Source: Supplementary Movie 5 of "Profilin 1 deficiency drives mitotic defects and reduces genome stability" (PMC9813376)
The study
The authors reduce or remove Profilin 1, a small actin-binding protein encoded by PFN1, in cultured cells and mice, and examine cell division and the genome.

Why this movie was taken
It follows living heterozygous PFN1 knock-out (PFN1+/-, CRISPR/Cas9) RPE1 cells, a human hTERT-immortalised retinal pigment epithelial line; wild-type and PFN1-/- cells were filmed in companion movies. The cells were asynchronous and stably express H2B-mCherry (DNA, red) and EGFP-Tubulin (microtubules, green). The Methods name the red plasmid as mCherry-3xNLS, so the exact red marker is slightly uncertain. Left panel: merge of red and green; right panel: red only. Widefield fluorescence, 20x objective, z-stacks of 12 planes 2.4 µm apart. The text gives one image every 2 min; the printed clock and frame count suggest about 2.5 min. The clock (hours:minutes:seconds) runs from 00:00:00 to about 19:06:00. No scale bar.

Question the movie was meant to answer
How do the DNA and microtubules of these cells behave over time, through division and in the daughter cells?

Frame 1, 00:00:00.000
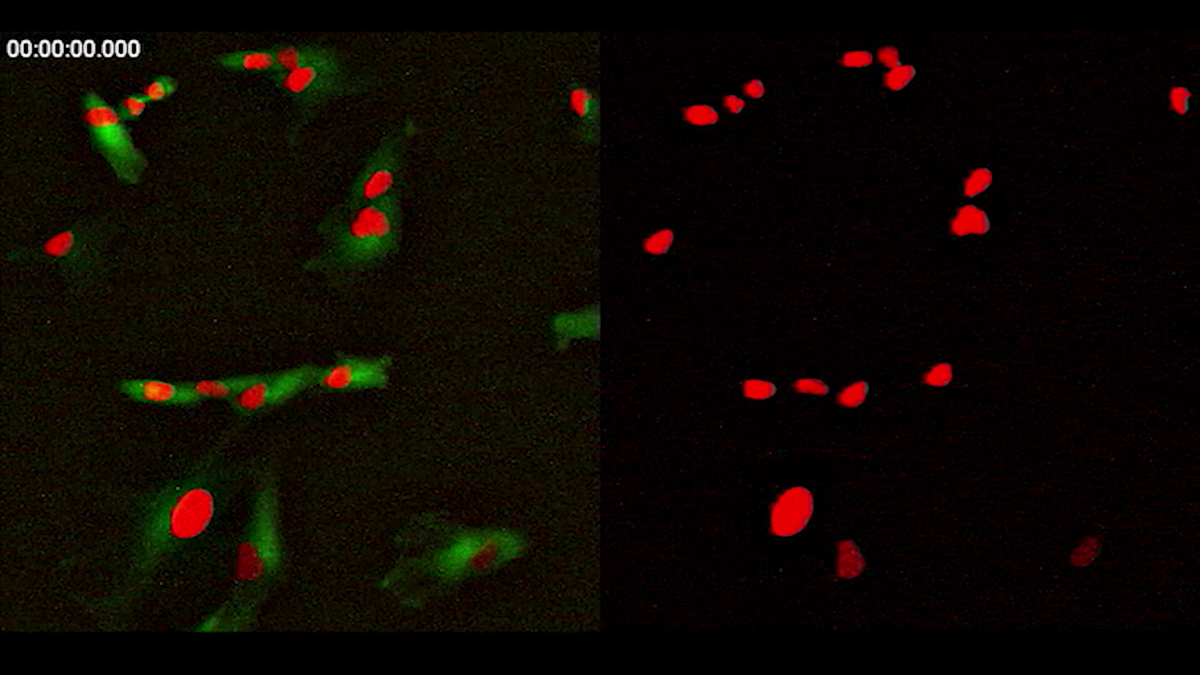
These are RPE1 cells with one working PFN1 copy, so they probably make less Profilin 1, the protein that recharges actin monomers with ATP and feeds them to formins. Dividing cells normally use that actin to stiffen the cortex as they round up and to build the contractile ring, while a microtubule spindle separates the chromosomes and the ring then cuts the cell between them. The movie asks whether reduced Profilin lets errors through, such as lagging or bridged chromatin, micronuclei or failed cytokinesis. The red marker will help identify itself: H2B should stay on condensed chromosomes, whereas an NLS protein should spread through the cell when the nuclear envelope breaks down.

One pair of cells is finishing a division that began before filming. Two small neighbouring nuclei near the upper edge lie in compact, tubulin-rich bodies joined by a thin tubulin strand with no DNA signal in it, so this is probably the midbody bridge left after furrowing.

The other cells are in interphase: they are spread or elongated, and EGFP-Tubulin fills the cytoplasm without an obvious spindle. The nuclei are already unequal. One flat cell carries an oval nucleus about three times the typical area, which suggests extra genome copies, perhaps from an earlier failed division, although area alone cannot measure DNA content. Another nucleus looks lobed, or may be two or three overlapping nuclei.

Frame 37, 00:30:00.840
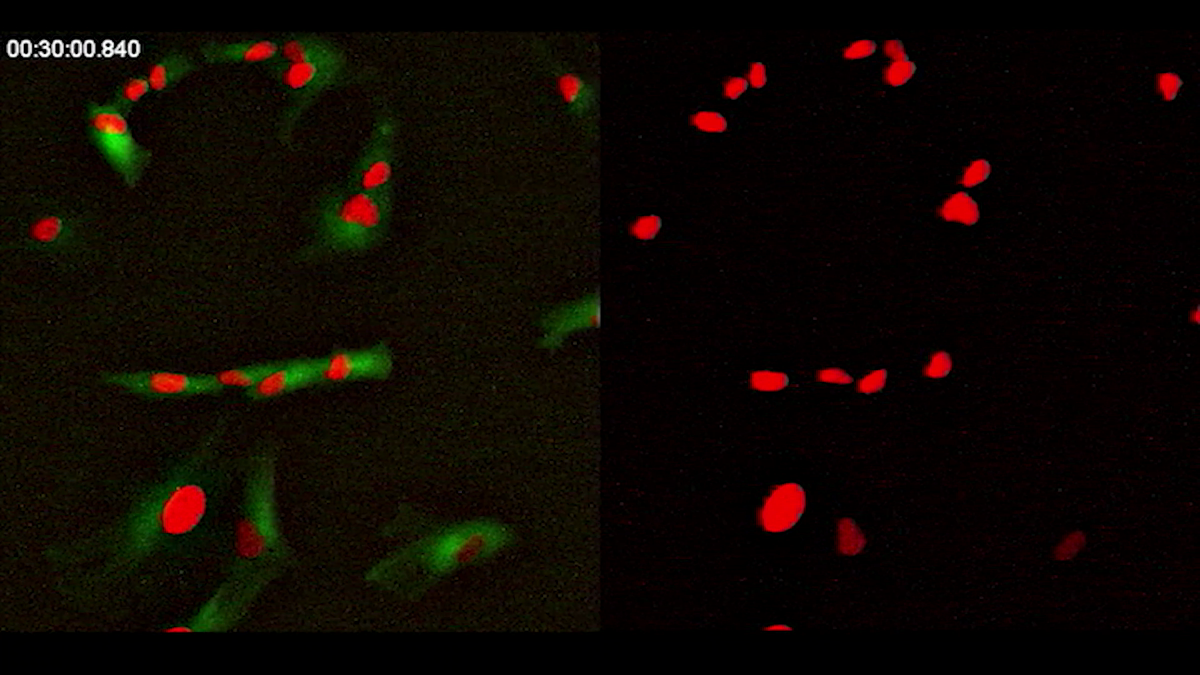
The pair of recent daughters leaves division during this half hour. The tubulin strand between them stays clear for about 15 minutes, then shortens as the two nuclei draw together, and is no longer distinct by about 00:27; abscission, or a bridge hidden by the approaching nuclei, would look the same here. Their nuclei grow by roughly 40 to 50% in area while the bright, compact tubulin around them dims, as expected when daughters flatten, import nuclear protein and decondense their chromatin.

No other cell rounds up, condenses its chromosomes or builds a spindle, and every nucleus holds its red marker, so H2B and NLS still cannot be told apart. Much of the small common displacement looks like stage drift, but the nuclei in the left part of the elongated chain advance toward its other end while a thin tubulin-filled process lengthens behind them. Migrating cells typically move their nuclei by actomyosin contraction and microtubule motors, so reduced Profilin evidently leaves motility working.

The lobed nucleus becomes more triangular without separating, so one deformable nucleus or overlapping nuclei both remain possible. The giant nucleus stays intact, with no sign of entering mitosis.

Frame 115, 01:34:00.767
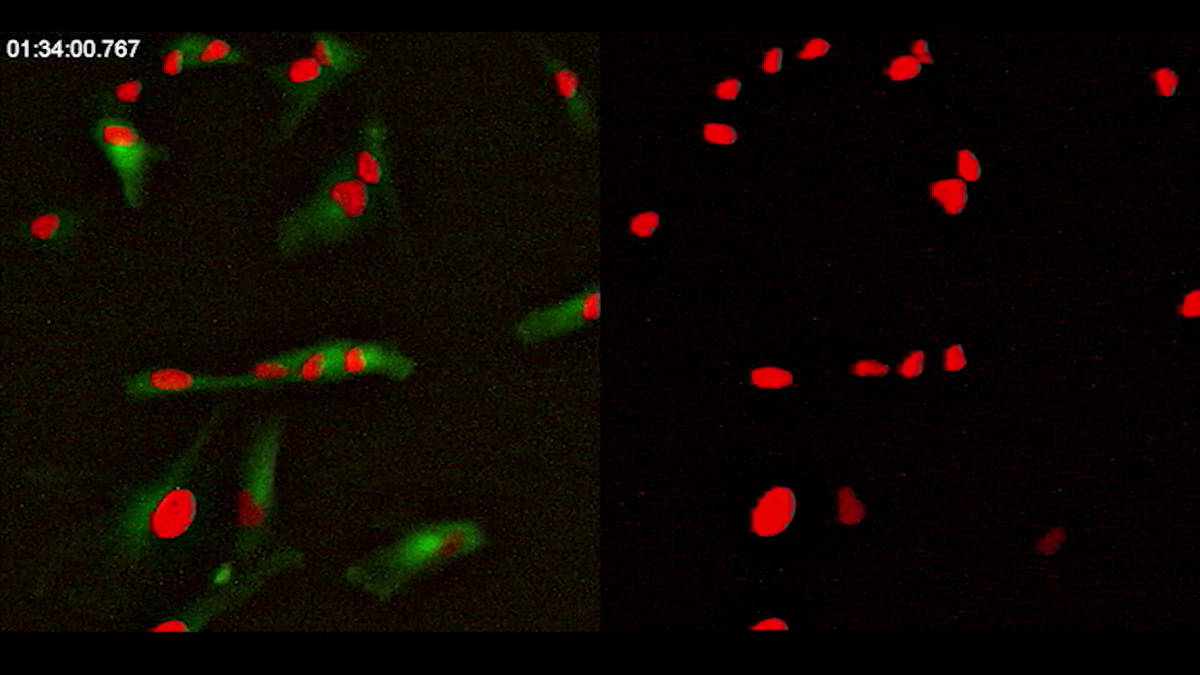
Apart from the young pair settling after division, the cells are in interphase, migrating and sorting themselves out. No nucleus condenses its chromatin or loses its marker, so the marker's identity stays open. The two daughter nuclei first close up until they touch, from about 00:40 to 01:25, and then move apart to about twice their 00:30 spacing, with no visible chromatin strand between them. Their division therefore probably ended in separate cells.

In the elongated chain, the two middle nuclei advance toward the leading nucleus, while the rearmost hardly moves and a narrow tubulin-filled neck stretches ahead of it. The tail behind that nucleus now shortens, so the rear retracts while the front extends, as expected if actomyosin contractility persists.

The nucleus beside the lobed one swings through a large angle, while the lobed nucleus remains whole. Such turning is often driven by dynein pulling on microtubules, or by cell reshaping.

Below the giant nucleus, two touching cells separate, and a compact tubulin-rich spot builds up in one process. Without condensed DNA it is not a spindle; it is probably locally thickened cytoplasm, or perhaps a cell fragment.

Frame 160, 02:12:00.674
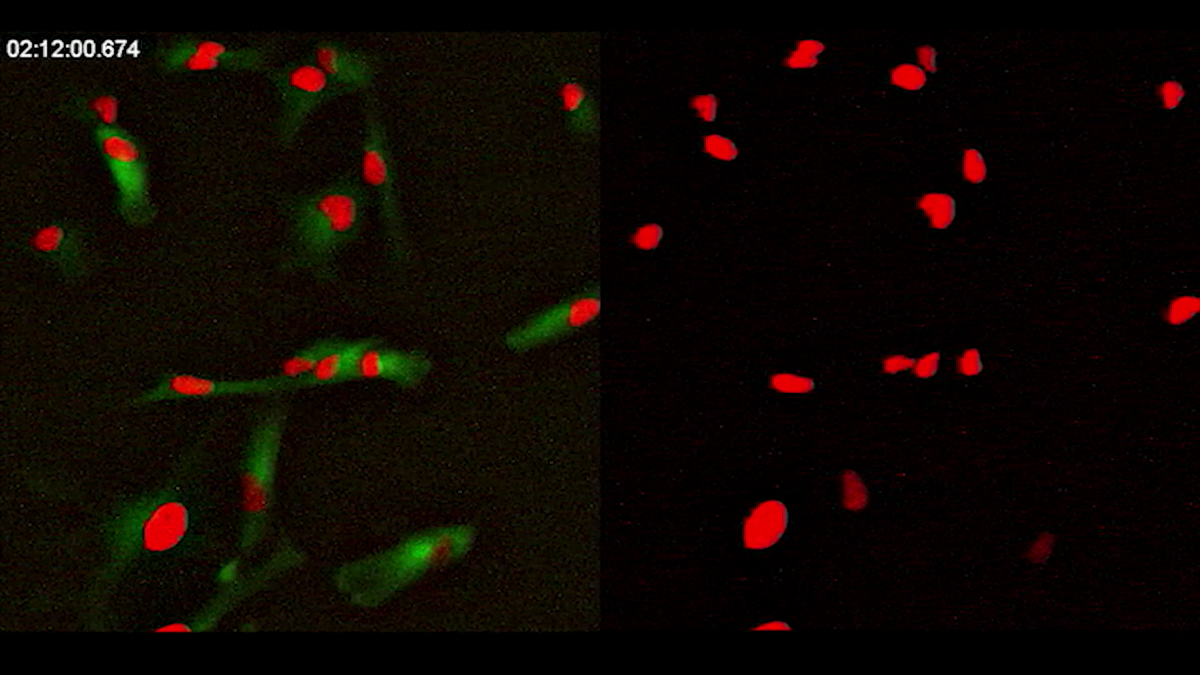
The cells stay in interphase and keep crawling, rearranging their contacts. No nucleus condenses or loses its marker, and the giant nucleus remains intact.

The lobed nucleus and its neighbour move apart, so they belong to separable bodies. The lobed nucleus itself stays whole and becomes heart-shaped with a notch, which makes one deformed or multilobed nucleus more likely, though tight overlap is still possible. Its cell draws in a broad extension, while the neighbour becomes a slender spindle shape.

In the chain, the rearmost nucleus now advances as its cytoplasm narrows to a fine tail, as if tension were finally pulling the rear forward. The two middle nuclei close up until they almost touch; because they began apart, this is crowding rather than a chromatin bridge. Two nuclei at the upper edge likewise converge and overlap, probably as cells slide past each other, not by nuclear fusion.

The compact tubulin spot dims only slightly and stays compact as it creeps along with the rear of the cell bearing the dim nucleus, so it is a lasting body, such as a thickened trailing tip or a cell fragment, rather than a brief thickening.

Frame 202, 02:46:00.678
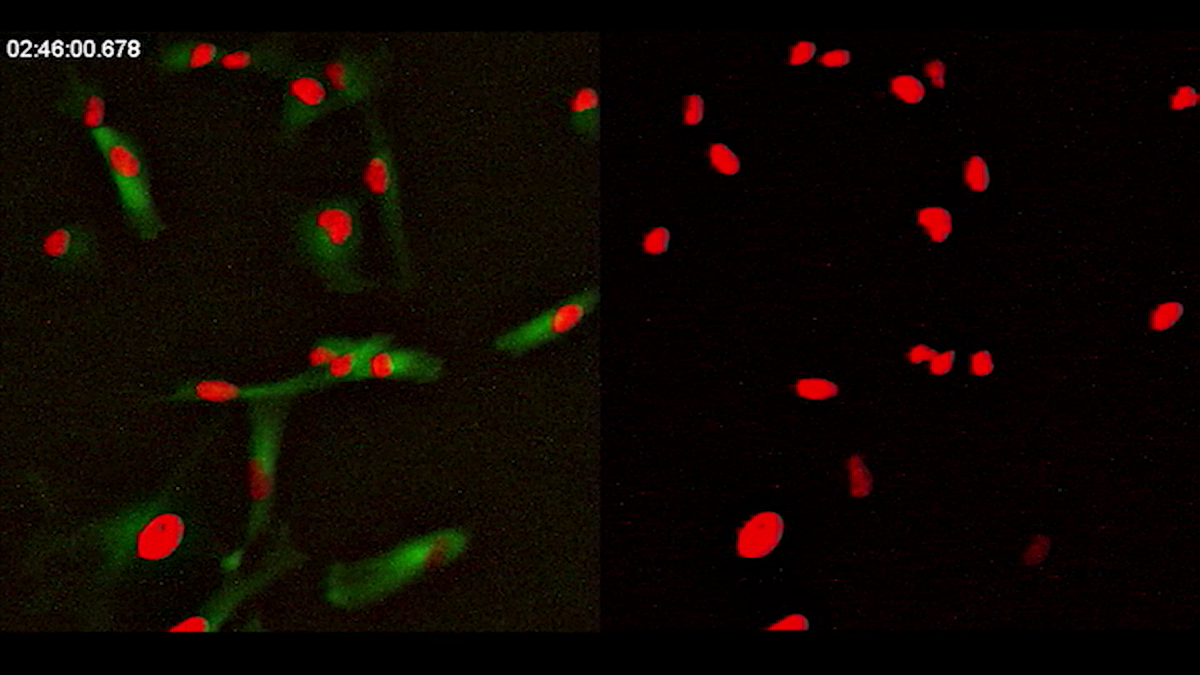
The cells stay in interphase and keep migrating, and this interval resolves one ambiguity. The two overlapping nuclei at the upper edge slide apart gradually into two intact bodies with a clear gap, which supports cells or nuclei passing each other and rules out fusion.

In the chain, the rearmost nucleus advances while its trailing tail shortens, so the rear is now being pulled in, probably by actomyosin contraction as adhesions release. The middle nuclei also move forward faster than the leading one, and the front pair of these three closes up. The two middle nuclei now touch or overlap, still as two bodies, so crowding remains the better explanation than a chromatin link. Below the chain, the dim nucleus also moves up its narrow cell toward it.

The lobed nucleus keeps its heart shape while its cell gathers in and leaves a short process, so the lobing outlasts the change in cell shape. The giant nucleus remains intact, and no chromatin condenses.

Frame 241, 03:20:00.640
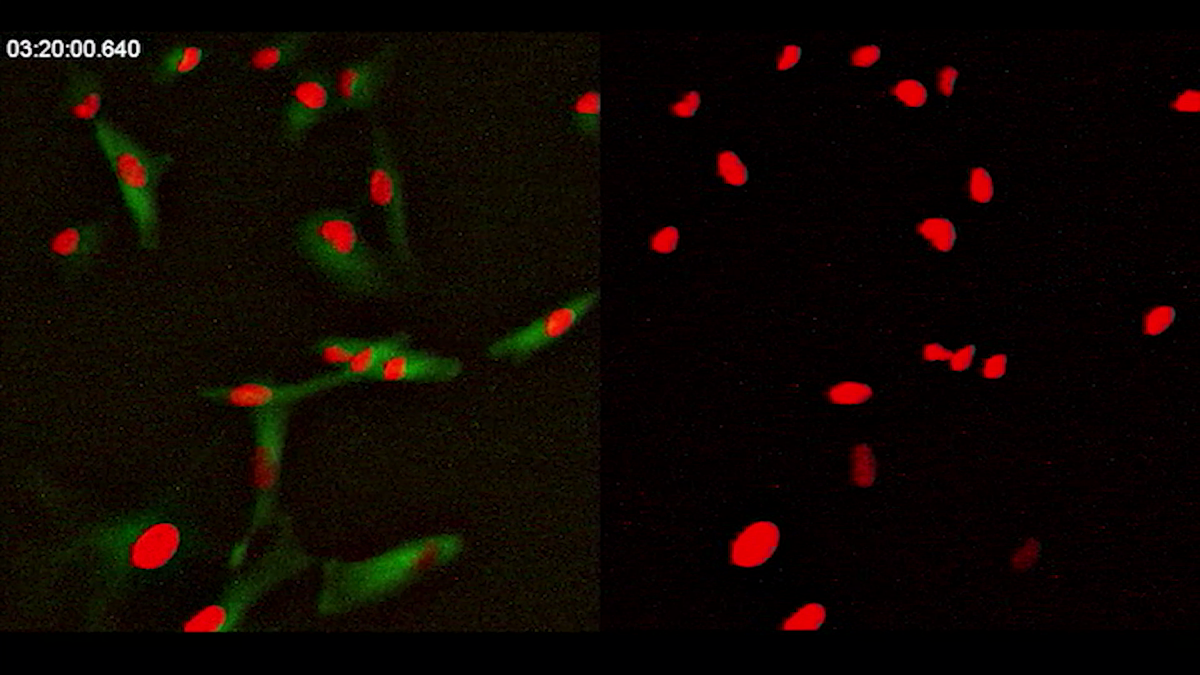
The cells remain in interphase, repolarising and migrating. No chromatin condenses and no nucleus loses its marker. At the upper edge, the two nuclei that have just slid past each other keep separating, so that their centres end more than twice as far apart as at the start, with no strand between them; they now behave as independent cells.

In the chain, the rearmost nucleus advances about twice as far as those ahead, its tail moving with it as the neck in front shortens. The whole rear is therefore being hauled forward, probably by actomyosin contraction. The middle pair still joins at a narrow contact, but its centres move slightly apart. Edge overlap remains likely, though a link cannot be excluded at this resolution.

The lobed nucleus stays indented while its cell extends cytoplasm toward one side, and the elongated cell at upper left grows a side protrusion. Both suggest new leading edges, so protrusion continues with reduced Profilin. The compact tubulin spot persists and becomes more elongated as it follows its retracting cell.

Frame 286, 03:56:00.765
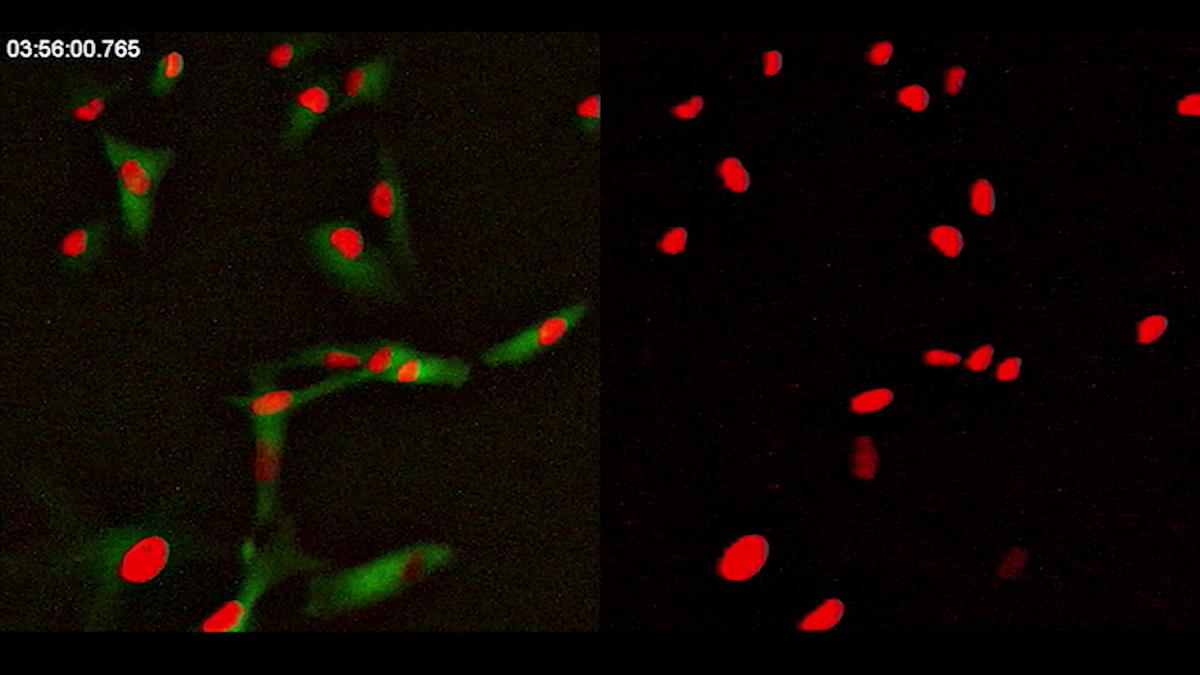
The crowded cells in the chain now pull apart, which settles the status of the middle nuclear pair. Their narrow contact thins and opens into a clear gap by about 03:44, with no visible strand afterwards, so edge overlap is better supported than a persistent chromatin bridge. The trailing partner stretches into a rod while the other advances toward the leading nucleus. A separate tubulin-filled process now extends back from the rod-shaped nucleus, beside the neck of the rearmost cell, so these are probably distinct cells sliding along each other, their nuclei squeezed by cytoskeletal tension. The rearmost nucleus tilts into line with its neck as it advances.

The lobed nucleus gradually loses most of its notch and becomes a compact oval. This favours one deformable or turning nucleus over fixed lobes, though overlap is not excluded. The elongated upper-left cell broadens into a triangle, spreading at one end while its opposite tail shortens. The giant nucleus shifts away from the neighbour below it, still intact. No cell enters mitosis, so the marker's identity remains open.

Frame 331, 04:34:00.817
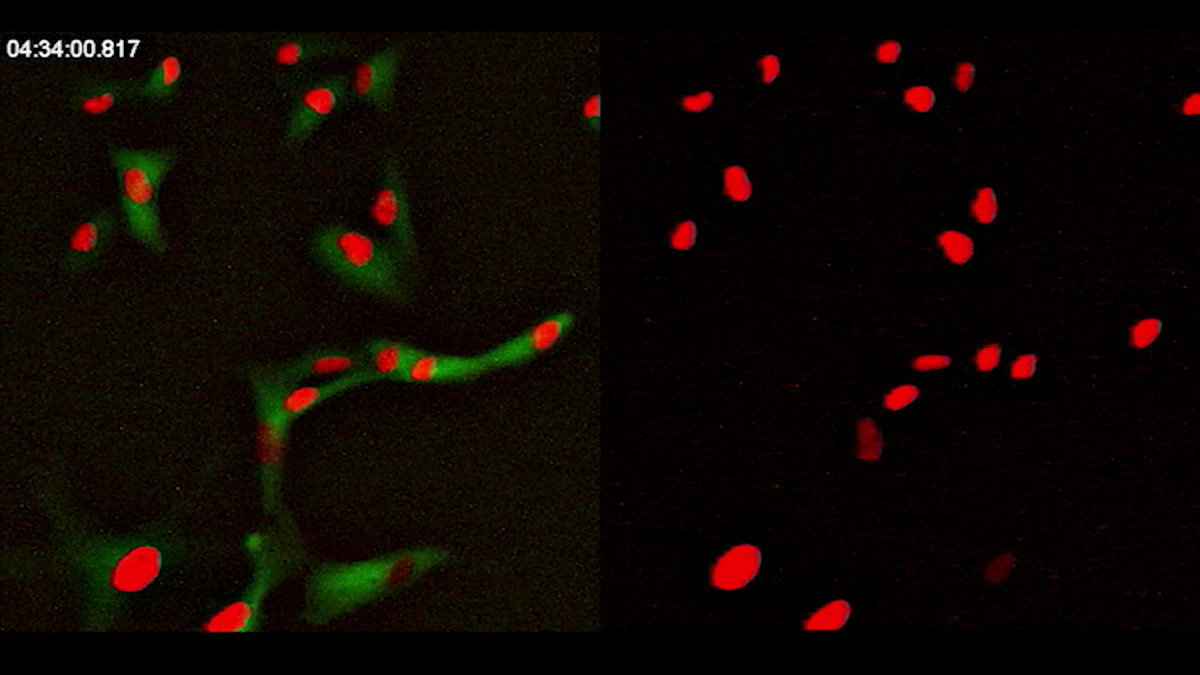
The cells stay in interphase, and the chain now makes contact with the solitary cell ahead of it. The tips of the two cells approach until, by about 04:22, the gap has closed, and a continuous tubulin-filled bridge then thickens between them. Their nuclei stay far apart, so protrusions meeting and overlapping, perhaps with new adhesion, is more likely than cell fusion or a bridge left by division.

The rearmost nucleus moves farther into its neck and becomes shorter, while its old tail largely disappears. Rear retraction is therefore nearly complete, probably through actomyosin contraction and release of adhesions. The dim nucleus follows it up the narrow cell. The rod-shaped nucleus lags slightly backward and its gap from the former partner widens, with no visible strand, further supporting separate cells.

The formerly lobed nucleus regains a slight indentation, consistent with a deformable or turning nucleus. The giant nucleus remains intact, and no chromosomes condense.

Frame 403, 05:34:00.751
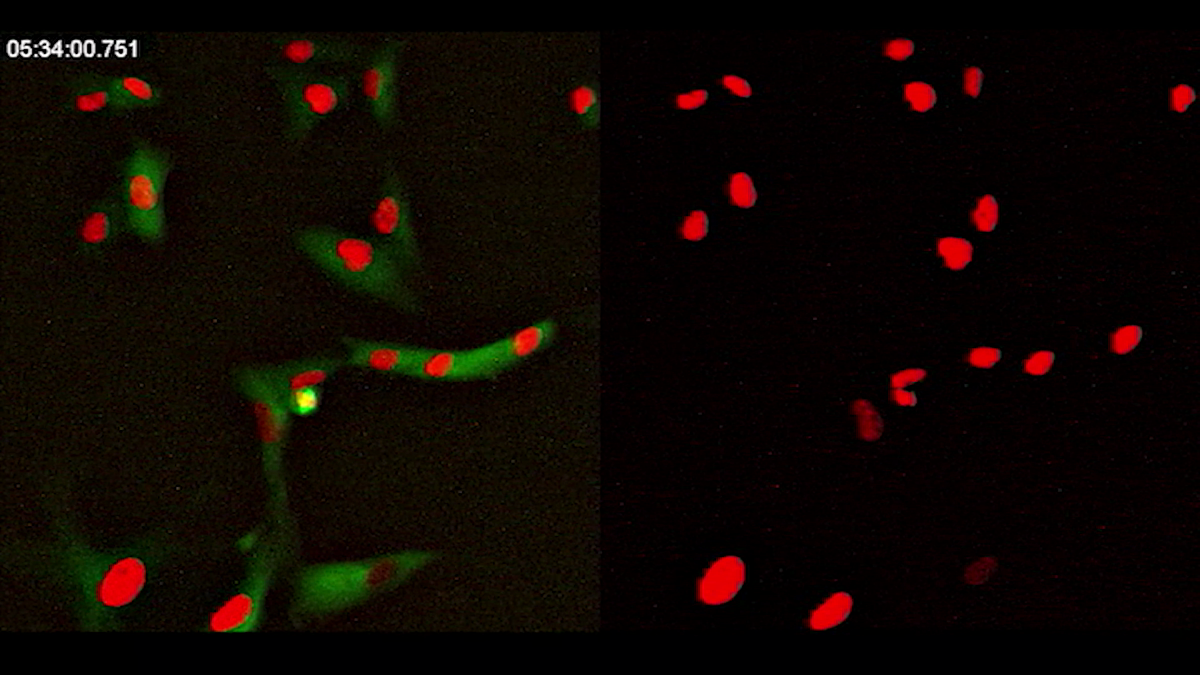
The rearmost cell of the chain now rounds up, probably making this the movie's first mitotic entry. Its nucleus is still a smooth oval at about 04:54, then shrinks by 05:04 as tubulin builds up over it. By 05:14 its long process is gone, the tubulin is a compact bright body, and the DNA is small and jagged. Condensing chromosomes and a forming spindle would explain this, with actomyosin tension rounding the cell despite reduced Profilin. Its earlier shortening may therefore have been partly preparation for division, not only migration.

The red marker stays on the compact chromatin, favouring H2B over NLS if the envelope has broken down. No clear spindle poles or chromosome separation appear by 05:34, so cell death with shrunken chromatin remains possible.

The chain splits as the rod-shaped nucleus falls back beside the rounded cell, while the three nuclei ahead space out along continuous tubulin, in cells too closely apposed to separate here.

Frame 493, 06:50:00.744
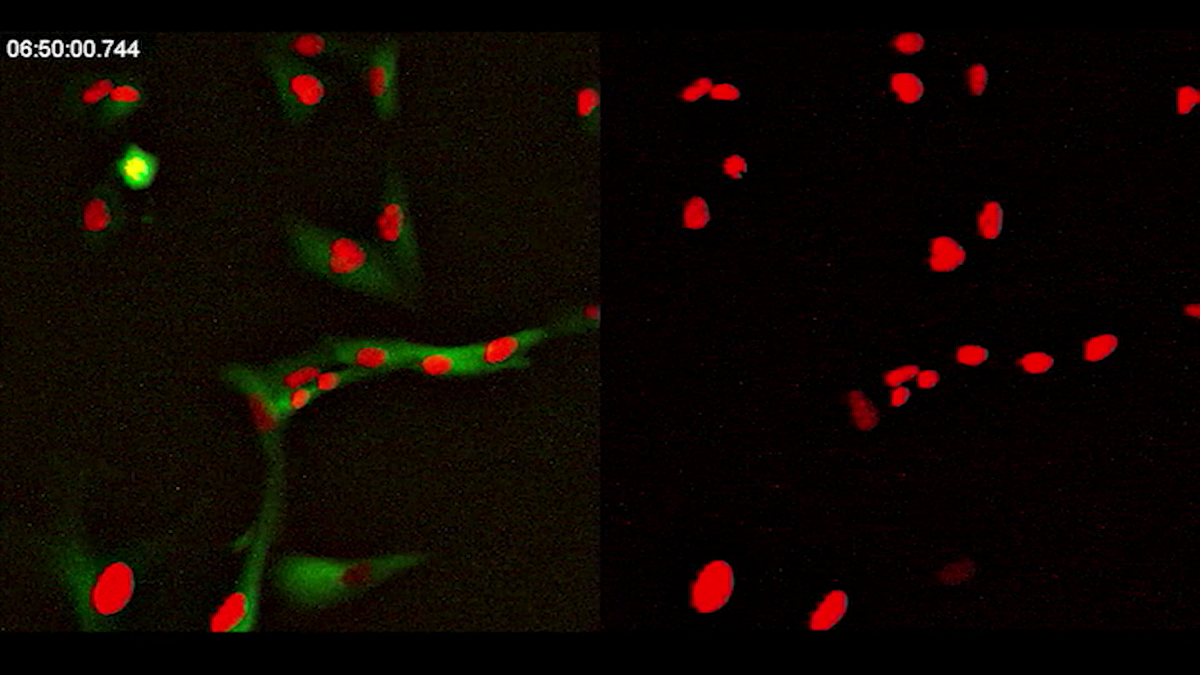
The rounded cell completes chromosome segregation, so it was in mitosis and not dying. Its condensed DNA forms a short bar by about 05:40, consistent with a metaphase plate, and begins to split at about 05:52, giving two masses by 05:55. From condensation near 05:12, anaphase takes about 40 minutes to begin, with no obvious long arrest.

The cell then furrows: by 06:02 two tubulin-rich bodies are joined by a narrow tubulin neck with no DNA signal resolved across it, consistent with a closing contractile ring and a midbody. The neck stays visible for roughly 15 to 20 minutes while the daughters enlarge and smooth and their tubulin dims, consistent with chromatin decondensing and cells flattening. No bridge or micronucleus is evident, but the rod-shaped nucleus partly overlaps one daughter, and packed cytoplasm hides whether abscission finished.

The triangular upper-left cell now enters mitosis too: its tubulin brightens and its edges retract by 06:36, and by 06:50 it is round with small, jagged DNA. Its cortex can evidently still drive rounding with reduced Profilin. The red marker stays on condensed chromosomes in both cells, strongly supporting H2B over a soluble NLS protein.

